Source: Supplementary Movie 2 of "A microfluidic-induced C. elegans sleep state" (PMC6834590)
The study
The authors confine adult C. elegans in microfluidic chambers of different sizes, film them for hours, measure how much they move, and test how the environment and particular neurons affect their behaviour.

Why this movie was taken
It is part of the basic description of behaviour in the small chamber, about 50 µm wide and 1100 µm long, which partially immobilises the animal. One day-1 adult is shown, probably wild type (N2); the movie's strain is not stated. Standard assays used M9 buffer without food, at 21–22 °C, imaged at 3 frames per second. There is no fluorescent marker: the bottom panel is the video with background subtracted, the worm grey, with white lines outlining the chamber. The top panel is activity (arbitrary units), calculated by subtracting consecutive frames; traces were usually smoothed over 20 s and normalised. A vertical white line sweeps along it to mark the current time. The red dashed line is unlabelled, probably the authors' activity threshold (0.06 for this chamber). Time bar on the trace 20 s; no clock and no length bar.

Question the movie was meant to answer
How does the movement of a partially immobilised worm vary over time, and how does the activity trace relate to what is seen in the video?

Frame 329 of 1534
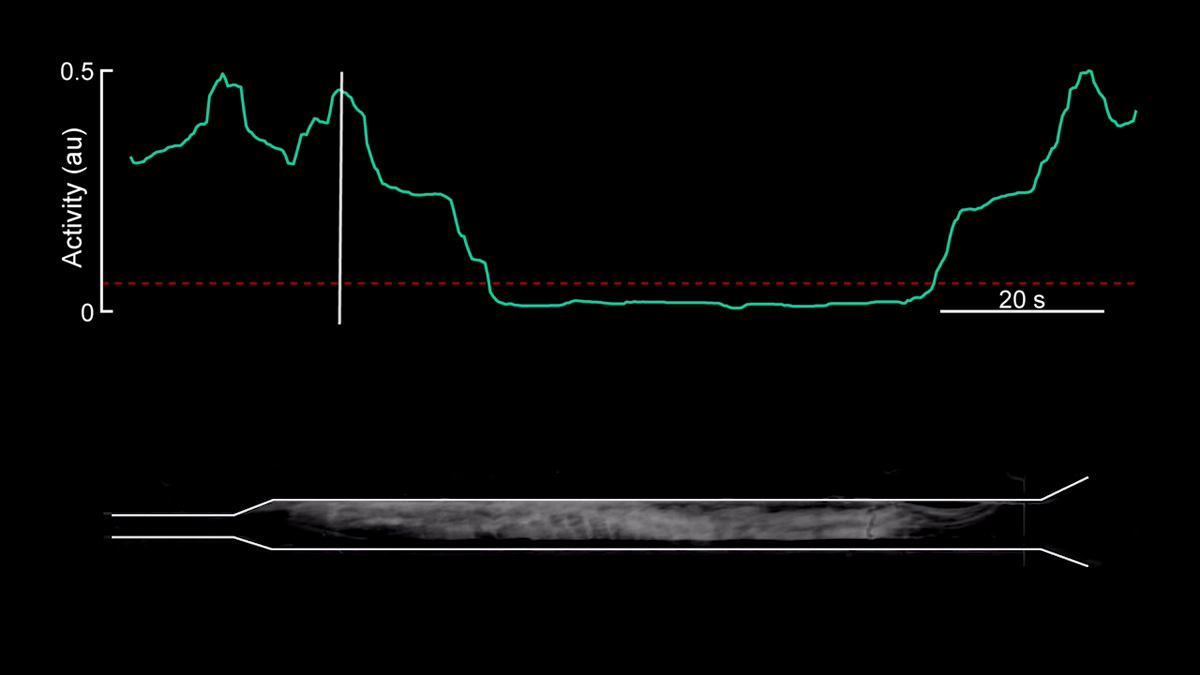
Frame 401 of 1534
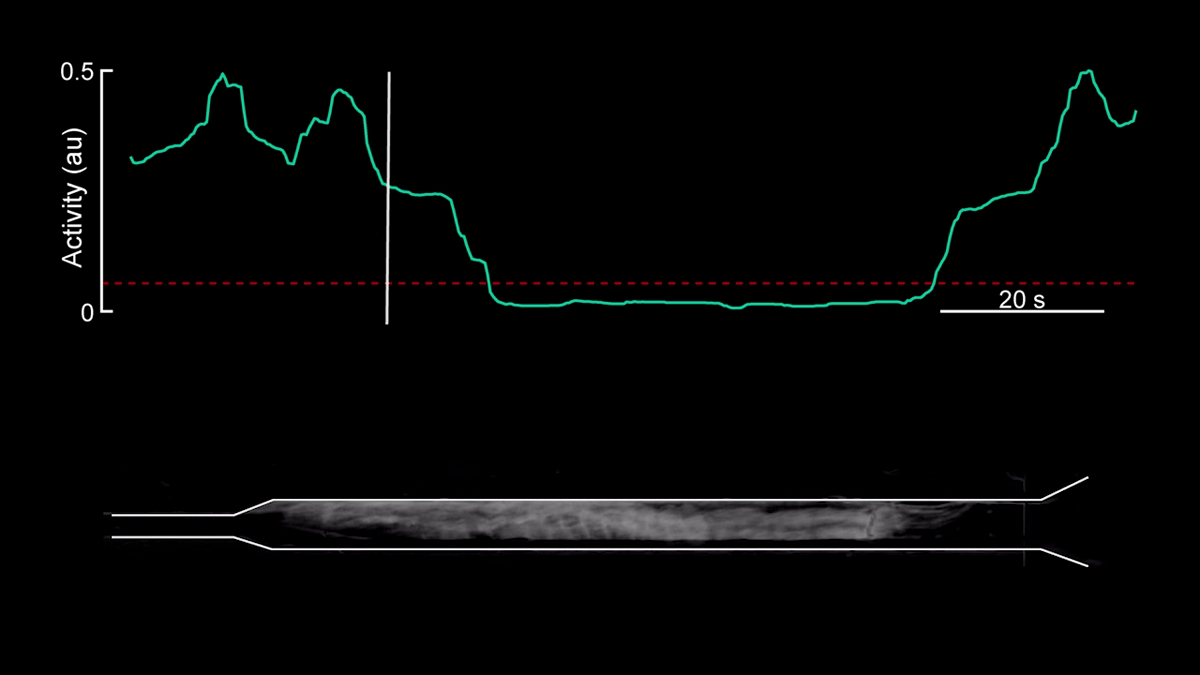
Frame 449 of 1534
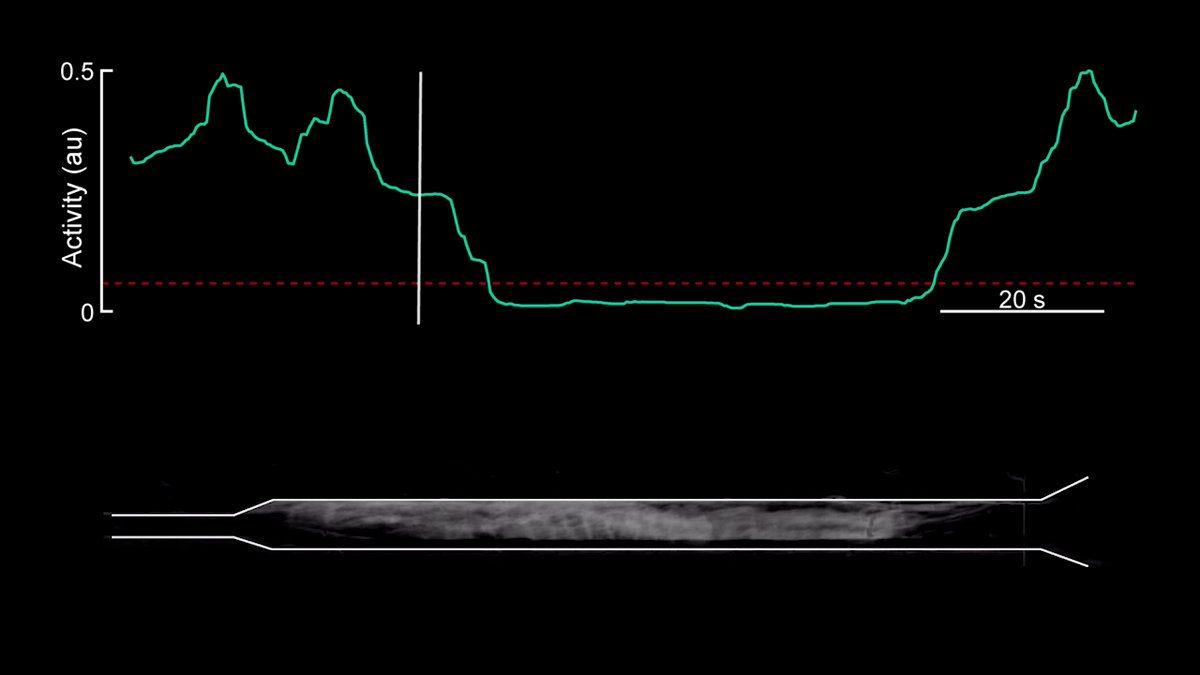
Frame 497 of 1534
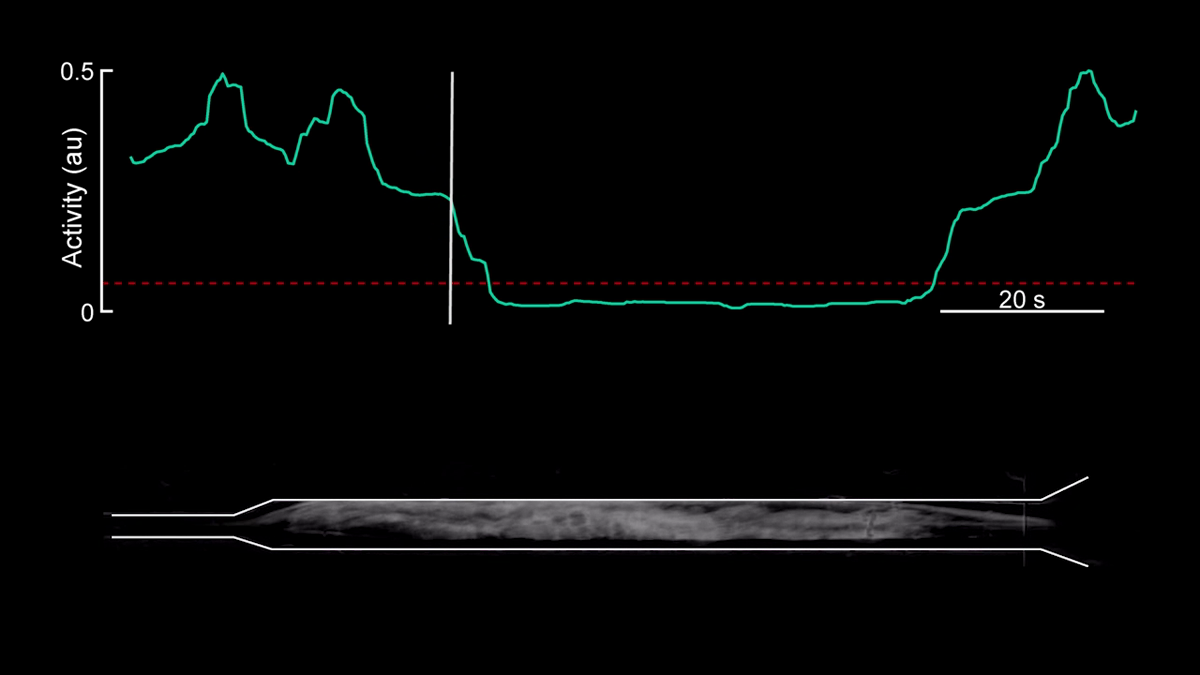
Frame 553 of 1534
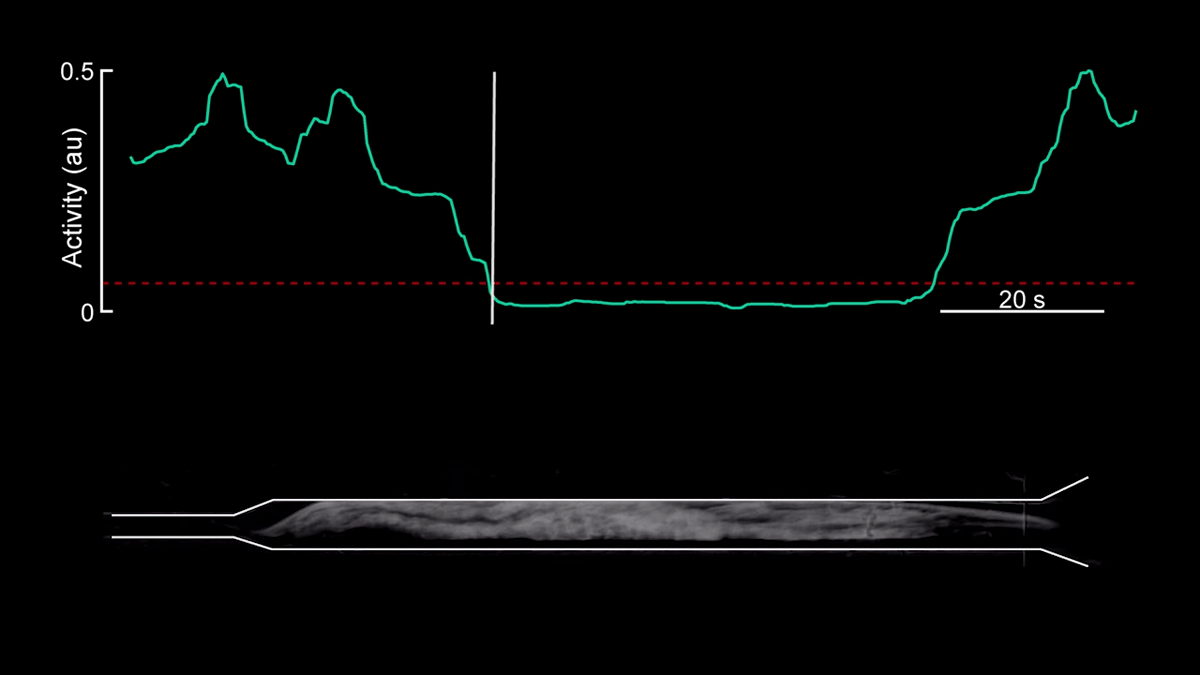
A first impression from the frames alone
The worm shuts down region by region: the trunk quietens first, then the head, and the tail moves last. Seen: trunk texture rearrangement drops at about 37-38 s of trace time. The head goes on straightening and curving for several seconds, and the tail makes the last movement about 1 s after the trace crosses the dashed line. Known: RIS and other sleep-active neurons are usually described as imposing global quiescence, with RIS acting strongly on the head. Inference: the trunk motor circuit may lose drive before the head and tail circuits, so entry would be staged and not one command. The alternative is mechanical: the ends have more room, so weak residual drive shows there and is hidden in the trunk.

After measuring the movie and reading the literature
Worm's trunk quietens before its ends at rest
In the one rest bout filmed here (1 entry, 1 worm), trunk movement fell to about a third some eight seconds before the general stop while head and tail kept moving, and the head, not the tail, was last; the only other worm that could be scored stopped in a different order, and region-by-region freezing was already published in 2014.

A C. elegans adult in a narrow channel goes from squirming to rest. The first reader proposed a shutdown in order: trunk, head, then tail, perhaps because trunk circuits lose drive first. What that cause needs, namely muscle or neuron calcium along the body, many bouts, and the reversed orientation, cannot be tested with these files. The one order test available came out against it (Movie 1, below).

What is seen, in 1 entry of 1 animal: I removed repeated frames (about 192 distinct images, 0.64 s apart) and measured motion by region. At frame about 454 all three trunk regions drop together to 0.27-0.32 of wake, below their lowest wake averages of 0.50-0.63. Head (1.5) and tail (2.6) stay active, although both moved within their fixed image windows, which inflates those values. About 8 s later the general stop follows.

The rest of the order holds only in part. The trunk rebounds to 0.5-0.7 at frames 502-525. Counting any movement above floor, 7 of 14 trunk windows stop with the tail, 2 before and 5 after. Counting only strong movement, 10 of 14 stop before it, which favours the first reader. The tail is not last overall: the head continues, averaging half its wake motion in mid-bout, with the trunk at 0.04-0.11. Head motion also leads at waking. Tail stop and dashed-line crossing fall within one image interval.

In Movie 1, the only other scorable whole-body entry, the head stops first and mid-body and tail later; trunk-first appears in 0 of 1.

My preferred reading, about 60% and untested, is that declining drive ceases to move the tightly fitting trunk before the less confined ends, helped by settling into a resting posture. The lasting head-trunk split supports this. The one-step drop, the rebound, and the tail outlasting strong trunk movement in a narrowing speak against it. Staged neural shutdown remains possible (about 18%).

The source paper gives each animal one activity value; I found no regional timing in Figs 1, 2 and 4, the passages searched, or the Supplementary Information. Figs 3, 5 and 6 were not opened. A reviewer noticed tail movement in a worm labelled asleep.

Nearest known work, PMC4099128, asked whether regions fall quiet in order and found that strongly bent positions freeze first in larvae. PMC7252393 scores still bodies with moving heads. What is left as new is one confined adult's trunk-versus-ends example: low interest until many bouts show a fixed order.

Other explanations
1. Staged neural shutdown, trunk before ends (about 18%). For: one-step trunk drop below wake range; 10 of 14 trunk windows make their last strong movement before the tail. Against: trunk rebound; with the sensitive criterion 7 of 14 windows stop with the tail and 5 later; different order in Movie 1 (1 of 1). Required tests (muscle or neuron calcium along the body, many bouts, reversed orientation) cannot be run on these files.
2. Ordinary posture-setting (about 15%): head extends at u56-57 and tail moves to its held position by u69; regional freezing on entry is published. Against: the bend rule cannot be tested in this chamber. May coexist with the best explanation.
3. Elastic recoil of the tail from the narrowing (about 4%). For: brief last jump of about 1.5 px. Against: tail motion spans 12 images.
4. Display artefact or fixed-window occupancy alone (about 3%). Repeats were removed and the trunk windows stayed filled; occupancy does inflate the end values.
For Movie 1's order, a last bend travelling to the tail is a plausible ordinary cause, not tested.

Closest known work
Nearest: PMC4099128 (opened), larvae in lethargus, 37 animals: asks whether body regions become quiescent in a particular order; high-curvature positions freeze first, flatter ones follow. Same: region-by-region entry. Differs: order by curvature, larvae; here one confined adult. Left as new: only the trunk-versus-ends description in a confined adult, n = 1.
PMC7252393 (opened): scores sleeping worms 'body immobile but head mobile'; aptf-1 mutants keep body-bend quiescence but not head quiescence. Same: head and body dissociate. Differs: mutants, no entry timing.
PMC6736843 (opened): RIS activation stops locomotion (speed down 80% in 4-5 s) and elongates the anterior third. Same: regional RIS effect. Differs: optogenetic, no spontaneous entry order.

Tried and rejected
My claim in the first draft that tail and most of the trunk stop in the same interval was too strong: it holds for 7 of 14 trunk windows under one criterion and fails under the other. Reproducing the plotted trace to measure its lag: correlation about 0.95-0.97 but flat across lags, so the lag is undetermined. Single change-points mark u65-69 in the trunk and u69-70 in the tail, not the earlier drop at u56. First cursor search and a memory-heavy script failed and were redone. First Movie 1 segmentation caught chamber lines; redone with lines masked, 6 images flagged bad, none at entry.

